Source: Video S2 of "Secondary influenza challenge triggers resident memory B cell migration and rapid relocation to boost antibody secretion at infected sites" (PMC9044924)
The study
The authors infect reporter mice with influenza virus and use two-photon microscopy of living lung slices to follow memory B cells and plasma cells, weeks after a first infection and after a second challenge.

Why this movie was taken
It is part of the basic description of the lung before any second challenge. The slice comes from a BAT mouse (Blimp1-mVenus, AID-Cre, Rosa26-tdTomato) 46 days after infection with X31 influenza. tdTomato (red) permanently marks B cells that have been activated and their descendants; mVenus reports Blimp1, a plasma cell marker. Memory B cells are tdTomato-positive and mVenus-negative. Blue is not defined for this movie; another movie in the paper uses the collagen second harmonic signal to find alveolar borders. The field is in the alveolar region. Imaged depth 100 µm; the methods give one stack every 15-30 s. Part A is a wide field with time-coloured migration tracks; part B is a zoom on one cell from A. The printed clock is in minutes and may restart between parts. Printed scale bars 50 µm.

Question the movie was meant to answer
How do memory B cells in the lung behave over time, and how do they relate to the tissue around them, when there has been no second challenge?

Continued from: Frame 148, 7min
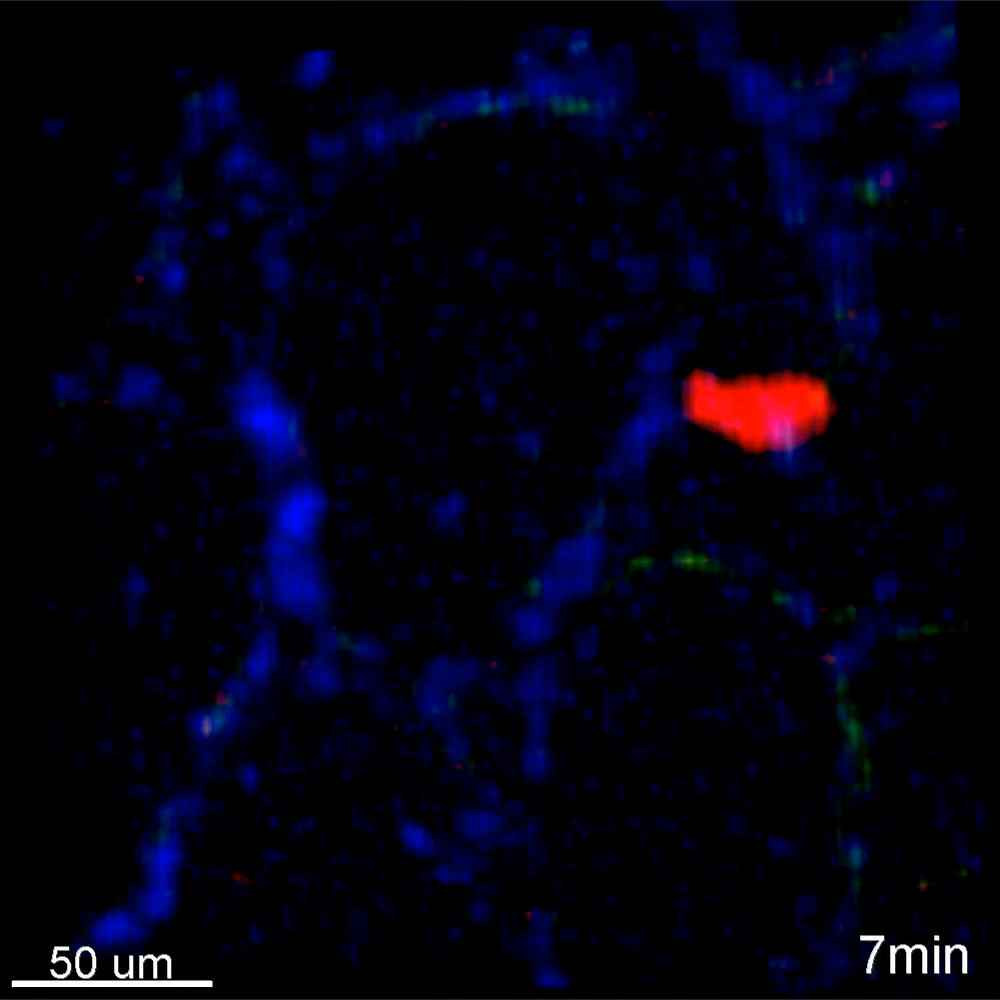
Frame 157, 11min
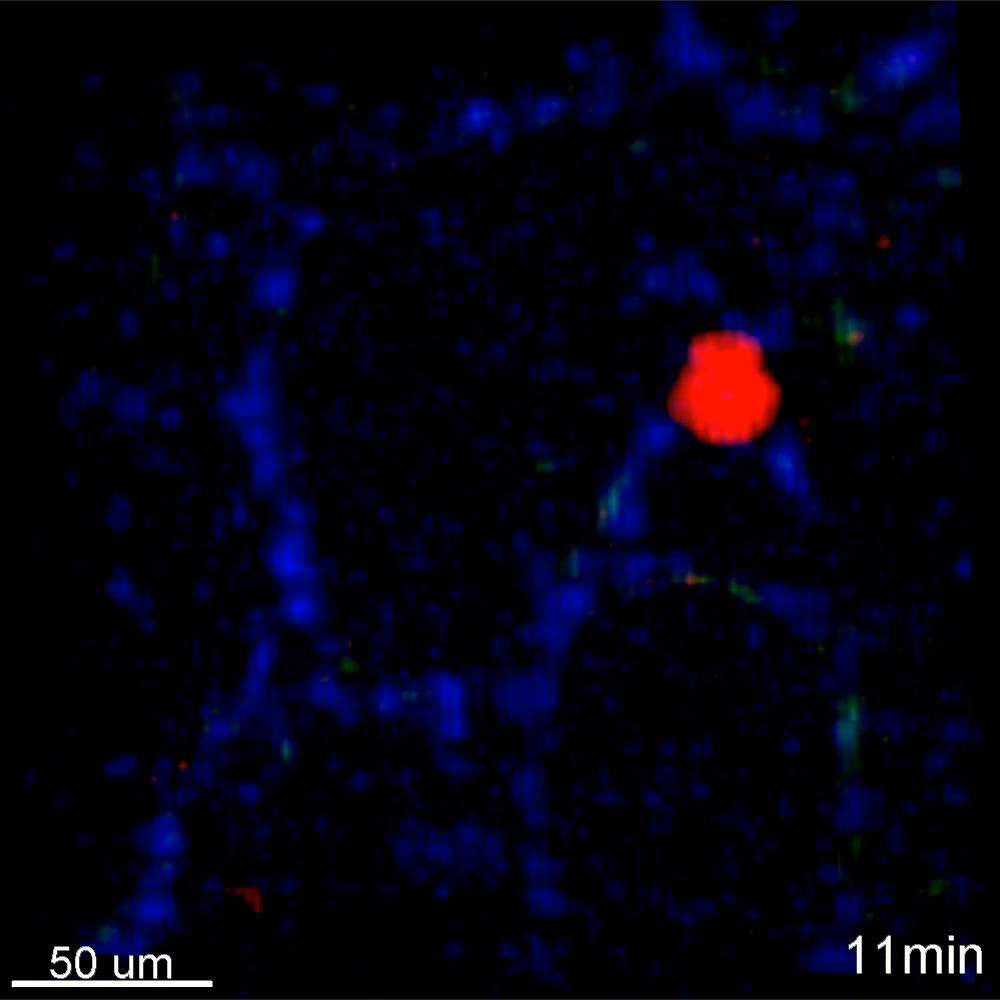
The memory B cell abandons its move toward the neighbouring septum, reverses, and gathers itself at the top of the collagen arch. In the first minute or so it stretches further, narrows at the waist, and shifts its bulk about 6 µm past the second limb (taking the cell as 9 µm), with its rear drawn in behind. By 9 minutes the bulk has swung back about 5 µm toward the first limb, leaving the former front as a tapering tail. At about 10 minutes a blunt protrusion rises away from the small airspace. By 11 minutes the tail is withdrawn and the cell is compact, with a small lobe on that new side.

The second limb barely moves sideways, so the reversal is the cell's own. Actin growth and myosin contraction have probably swapped ends, then turned again. Because the cell passed over that limb before returning, it looks less like a fixed obstacle. Net displacement is only 4–5 µm, back toward the first limb, despite a path of well over twice that, so this patrol is local searching, still without obvious mVenus.

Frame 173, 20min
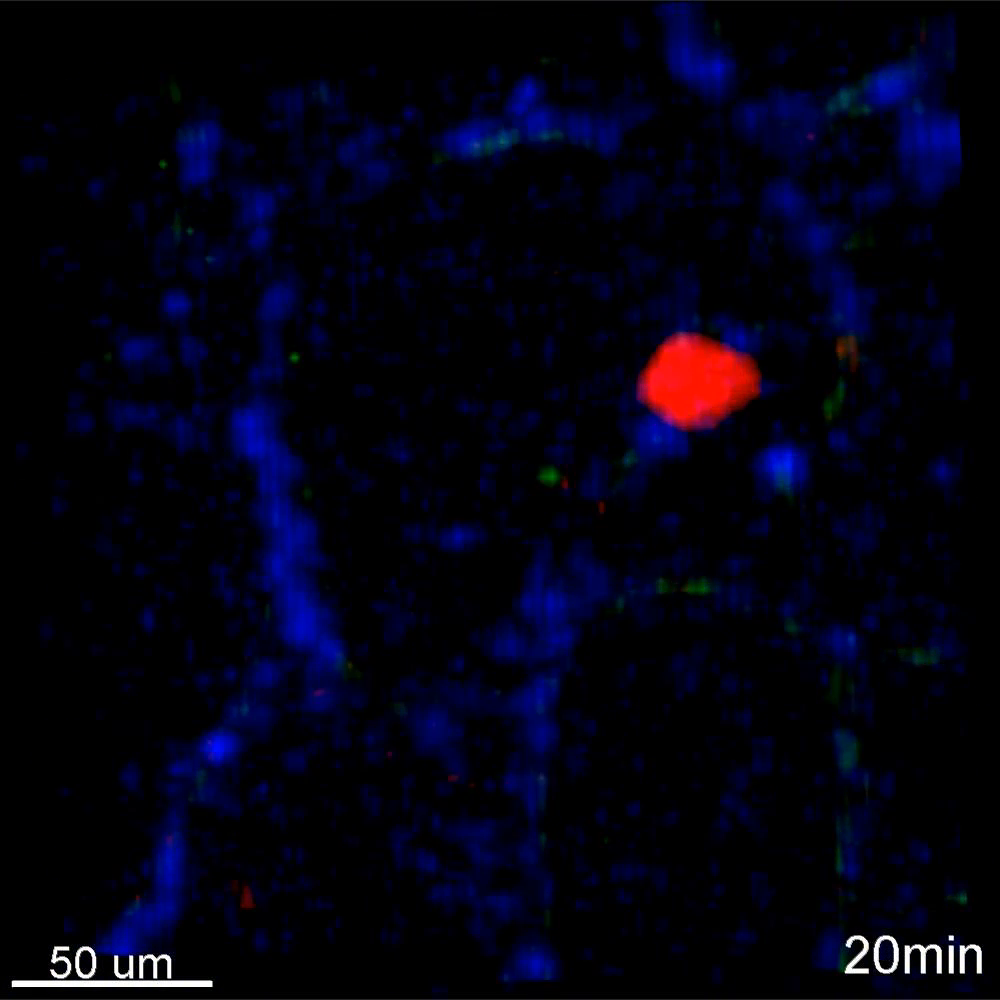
The memory B cell has settled into a stall at the top of the collagen arch, where it keeps reshaping without going far. The small lobe it had at 11 minutes did not become a leading front. By 13 minutes the cell has drawn it in and become angular, with one corner pointing down toward the first limb, and by 14 minutes it is round again. It stays compact, slightly oval, through about 17 minutes, then broadens toward the first limb and ends elongated over that limb's upper end, with a blunt taper behind.

Relative to the collagen it shifts only about 3 µm in 9 minutes (taking the cell as 9 µm), mostly in the last 3 minutes, while the tissue itself drifts by about 1 µm. Its actin cortex is probably still active, but for most of this time no front persists long enough to pull the body along; adhesion to the septum or local confinement could hold it. The renewed lean may be the start of backtracking, matching the stall and turn of the searching cell in the wide view. Obvious mVenus is still absent, so the cell still looks like a memory cell.

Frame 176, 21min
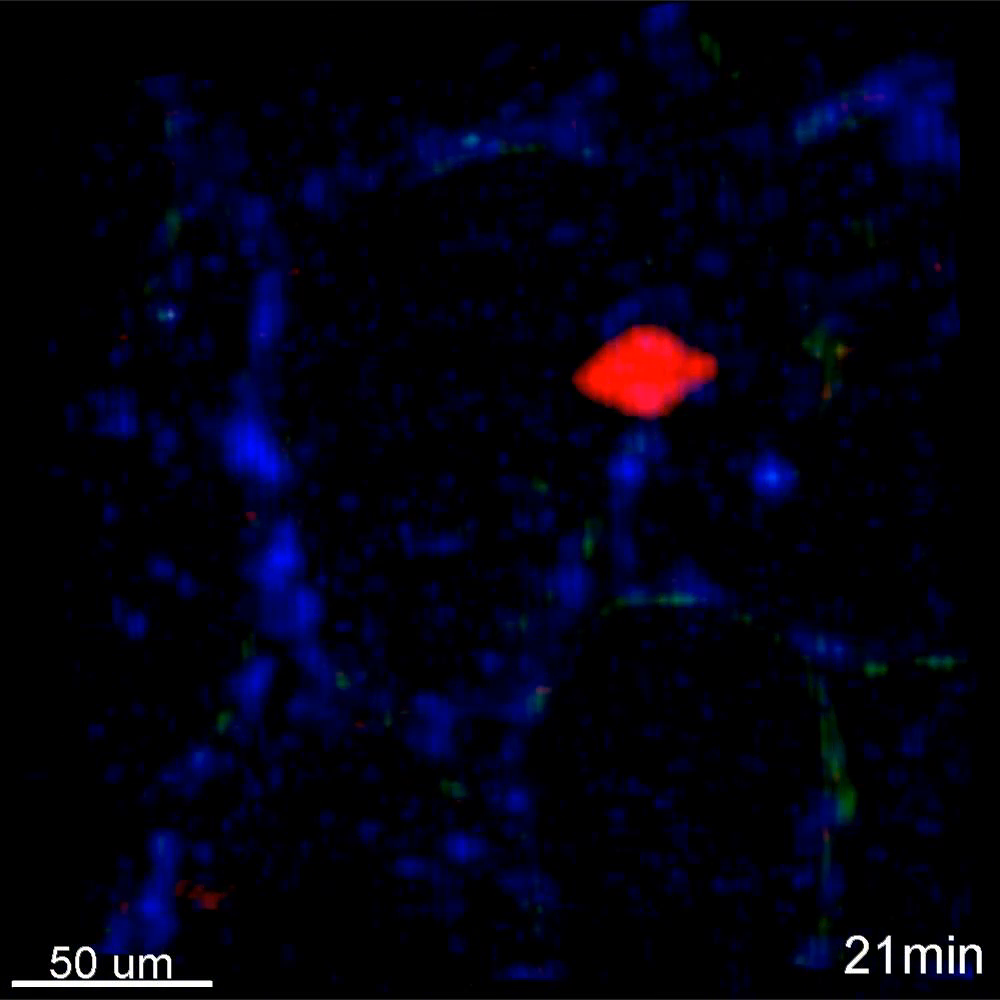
The memory B cell breaks its stall and backtracks, so the lean seen at 20 minutes was the start of a real reversal. It stretches before it travels: its edge facing the first limb advances while the rear lags and narrows. Within roughly the last half-minute the whole body shifts. The total is about 4 µm (taking the cell as 9 µm), of which 1–2 µm is tissue drift. The cell ends as a spindle, pointed in front with a small knob behind. That knob is probably a uropod, the contracted rear of a crawling lymphocyte, so actin growth in front and myosin contraction behind have probably become stably opposed again.

Its body now lies over the upper end of the first limb, with its tip reaching past it toward the airspace where it began. The limb therefore does not look like a barrier, although the cell may pass above or below it. Release of adhesion or a rebuilt front could have ended the stall. Obvious mVenus remains absent.

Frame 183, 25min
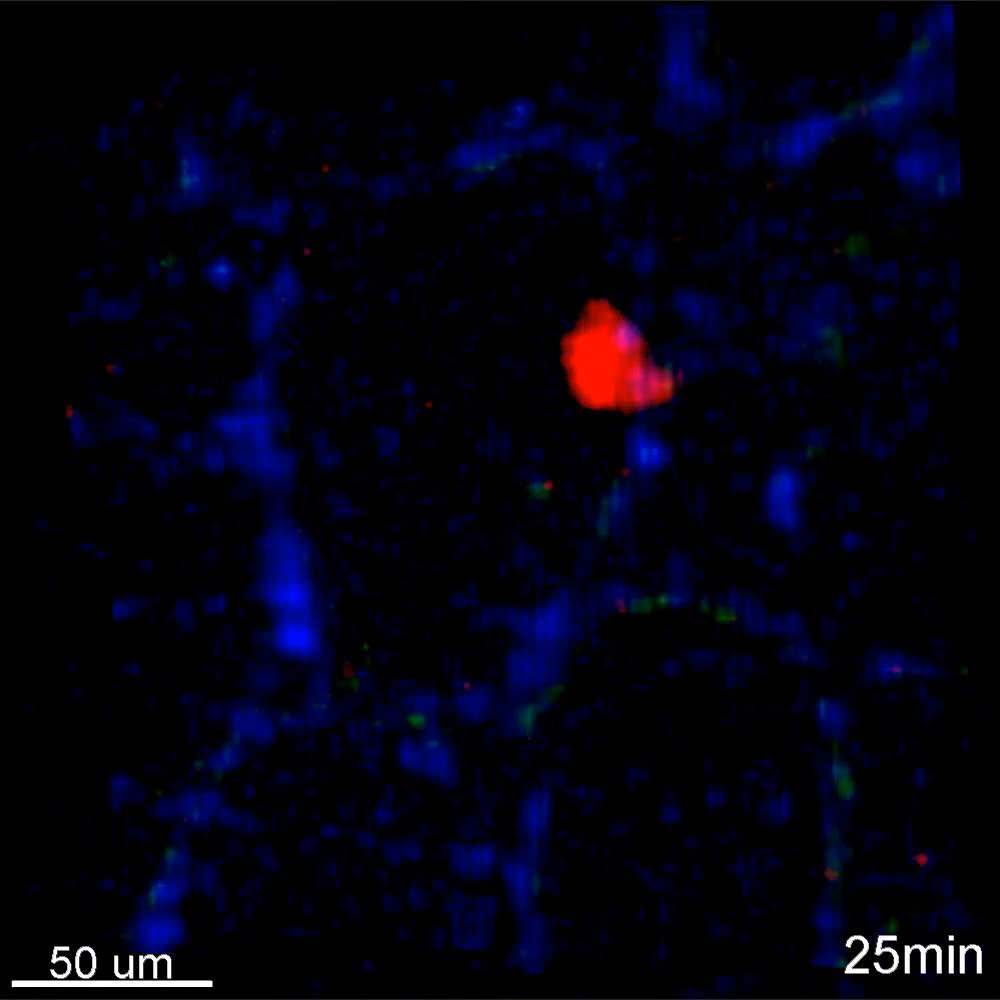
The memory B cell crosses back over the first limb toward the airspace where it began, but it wavers before committing. For about 2 minutes its body barely advances: the pointed front blunts, and the cell becomes briefly three-cornered, with one corner directed down the limb and the rear knob still trailing. The stable polarity suggested at 21 minutes therefore did not last.

By 24 minutes the cell has drawn in its rear and shifted toward the airspace, probably by myosin contraction. It then raises a small point away from the limb, and by 25 minutes this has become a taller lobe on a body now mostly past the limb. Relative to the collagen, it gains about 4–5 µm (taking the cell as 9 µm), mostly in the last 2 minutes. A new tail overlaps the limb's upper end, perhaps because the rear still adheres there, though depth is unresolved. The turn upward suggests it is probing along the alveolar border rather than entering open air. Obvious mVenus remains absent.

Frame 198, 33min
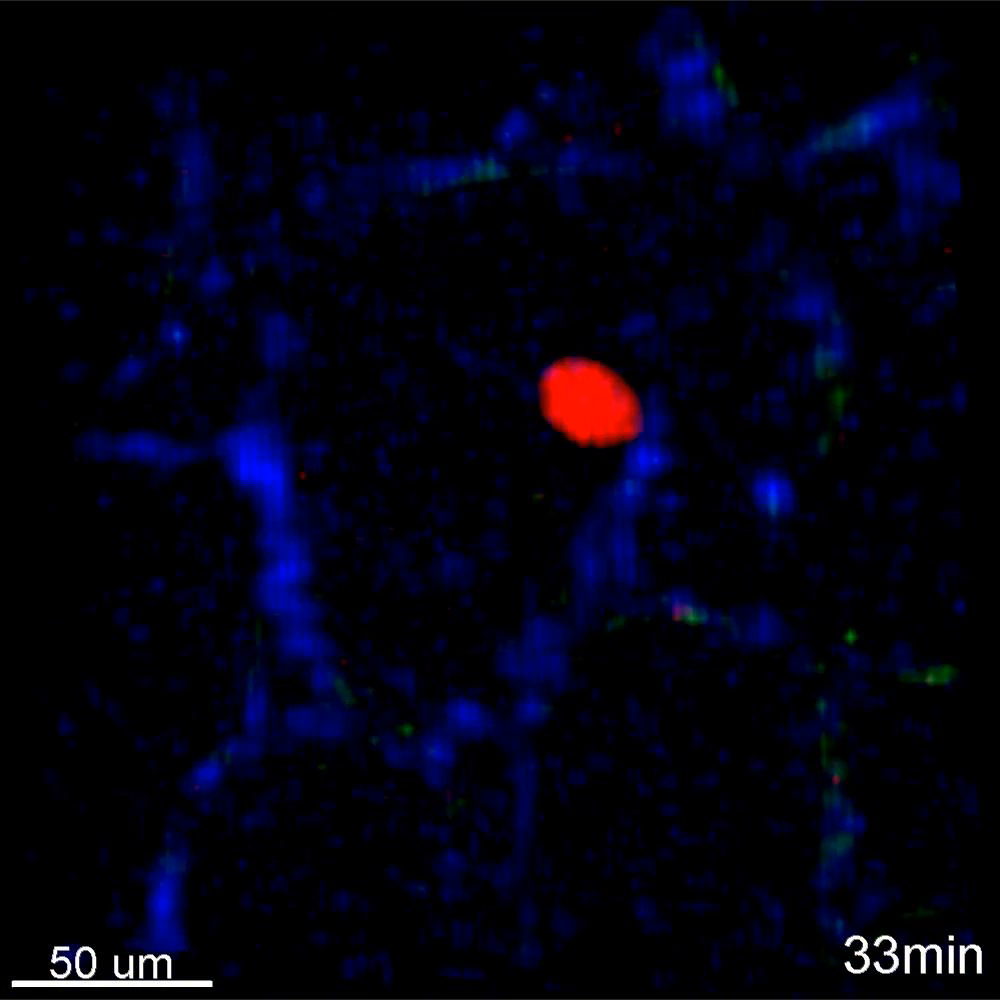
The memory B cell completes its return to the airspace side of the first limb, after trying several fronts that fail. The lobe raised at 25 minutes is soon reabsorbed, so that upward turn was only a probe. The tail stays tapered toward the limb's upper end through about 27 minutes, which fits lingering adhesion. At about 28 minutes the body leans back over the limb's end by some 3 µm (taking the cell as 9 µm), then gives that up. By 29 minutes it has pulled upward on two short feet, one toward the limb and one toward the airspace. The airspace-side foot grows by 30 minutes, then both are drawn in and the cell's profile shrinks by about a third, perhaps because it squeezes or tilts in depth.

In the last 2 minutes it shifts about 3 µm down alongside the limb and rounds into a smooth oval, probably as the actin-myosin cortex relaxes into a less polarised state. Net gain is only 3–4 µm in 8 minutes. The limb hardly moves, so this is crawling. The cell now rests beside the limb, matching the out-and-back search in the wide view, still without obvious mVenus.

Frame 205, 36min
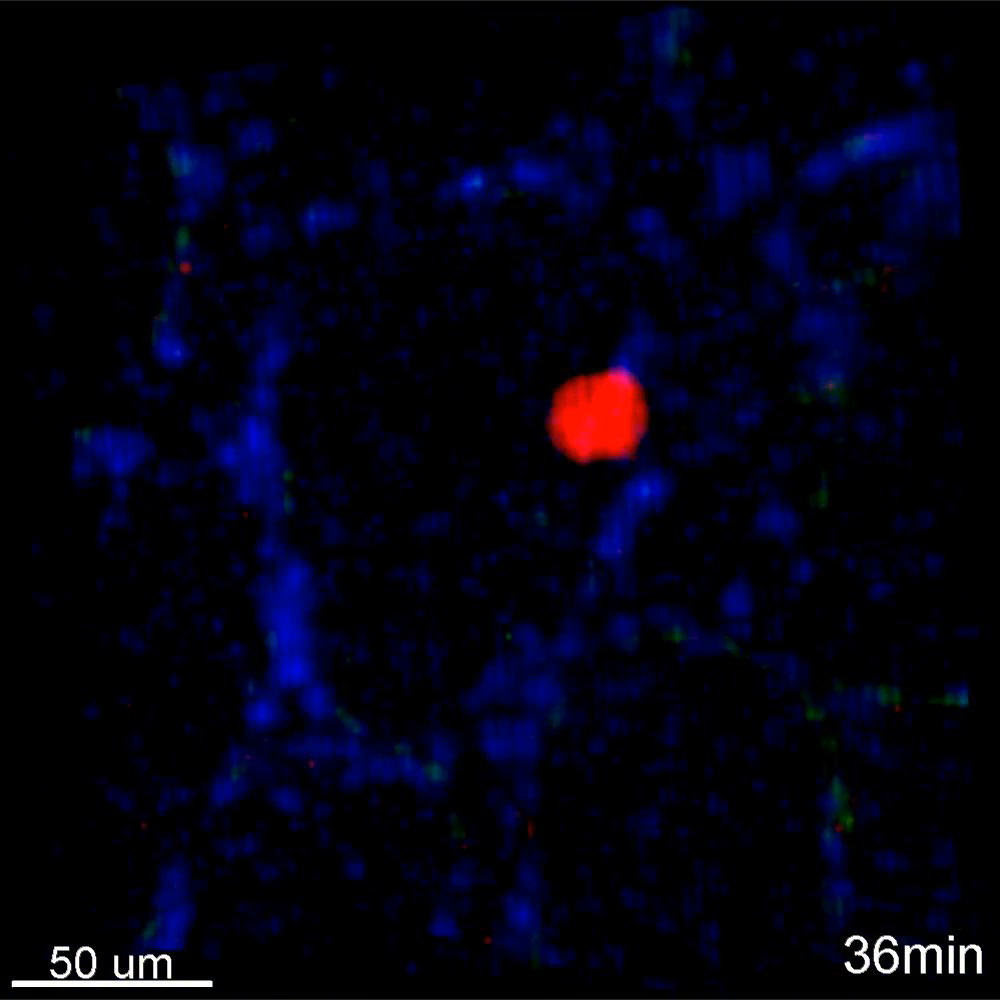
The memory B cell stays parked beside the first limb, but its cortex does not rest, so the smooth oval at 33 minutes was only a brief pause in reshaping. Within about a minute the cell dents on its upper side, then swings its long axis upright, with lobes pointing up along the wall line and down beside the limb. At about 35 minutes it briefly flattens sideways and pushes a lobe across the wall line, then withdraws it within half a minute and stands upright again. By 36 minutes it is nearly round, with a small corner toward a faint collagen patch above.

Its body shifts only about 1–2 µm (taking the cell as 9 µm), no more than the nearby collagen, so it is not crawling. Actin is probably pushing at changing sites without a lasting front, while adhesion keeps the cell in place. The cell sits mostly on the airspace side of an apparent break between the limb and that patch, so it may be anchored along the septum where collagen is sparse; depth is unresolved. Obvious mVenus remains absent.

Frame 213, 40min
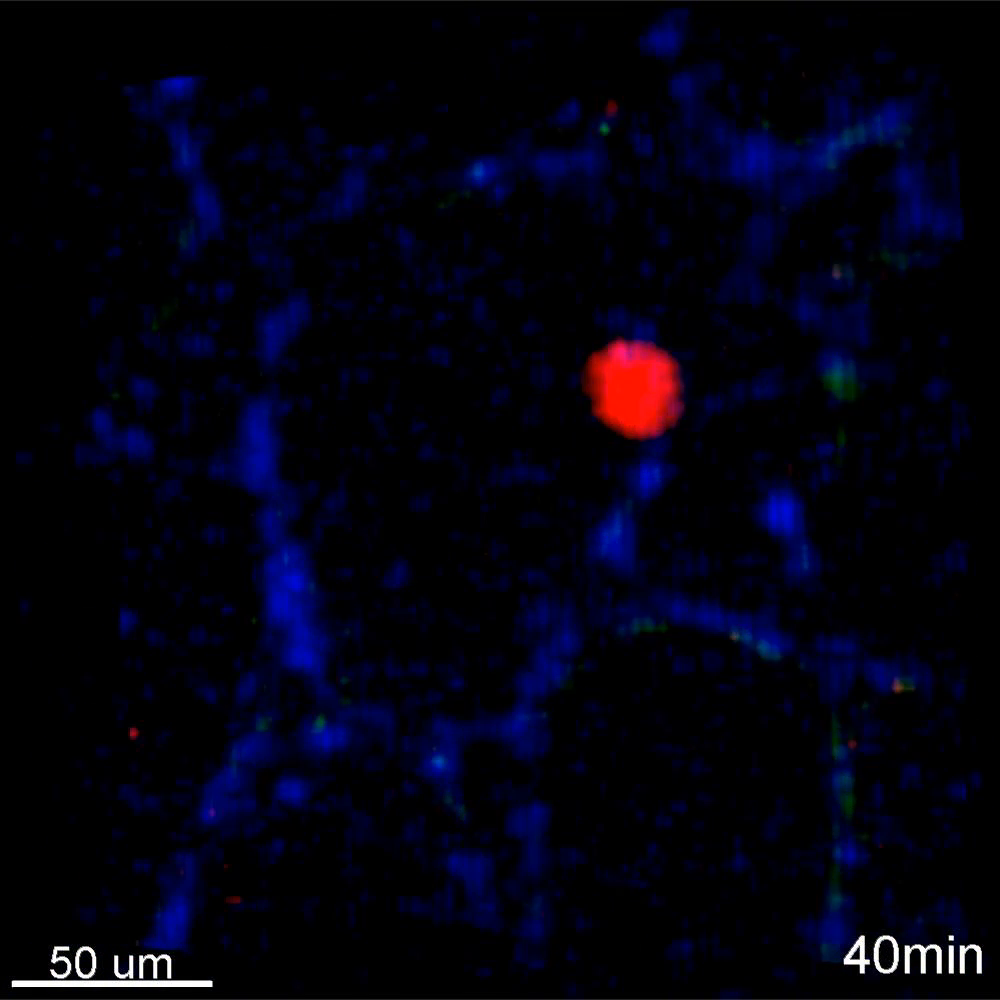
The memory B cell ends its parked phase by moving from the airspace side onto the alveolar wall line, into the apparent break between the first limb and the collagen patch above. It first reshapes: by 37 minutes it has become a sideways oval with its blunter end toward the wall, and it edges that way over the next minute. It then pauses, still broad, through about 39 minutes. By 40 minutes it has turned upright, shifted upward along the wall and become nearly round.

The total shift is about 4 µm (taking the cell as 9 µm), of which roughly 1 µm is tissue drift, so this is a short crawl. Actin probably built a front toward the wall, then redirected along it, with myosin drawing the body in. Alignment with collagen above and below favours guidance along the septum, perhaps through a collagen-poor stretch, though depth remains unresolved. This second visit to the wall supports repeated local searching by a resting memory cell, still without obvious mVenus.

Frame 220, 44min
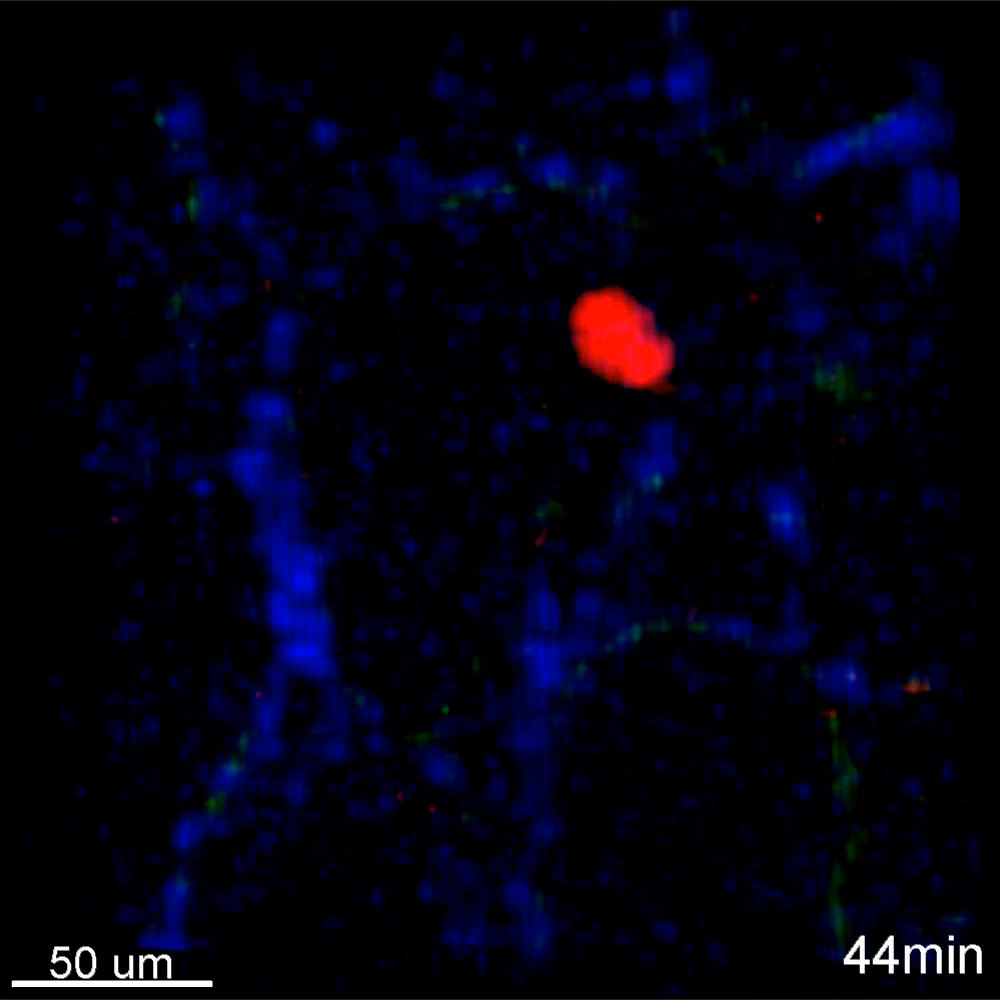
The memory B cell leaves the first limb and climbs along the alveolar wall line, again in two short steps separated by a stall. In the first minute it lengthens upward over the faint collagen patch, with its narrow end pointing back to the limb, so the rear was probably the last part to let go. It then holds its place through about 43 minutes, reshaping between angular and upright oval, and even settles back slightly. By 44 minutes it has swung its broad end up and toward the large airspace, and its body shifts about 3 µm in that direction.

The net gain is 4–5 µm (taking the cell as 9 µm), against roughly 1 µm of tissue drift. It ends two-lobed, with a small trailing point, which fits an actin-rich front and a contracting rear. A gap now separates it from the limb, so strong collagen is not needed for every step; fine matrix, epithelium or stromal cells may support it. Obvious mVenus remains absent.

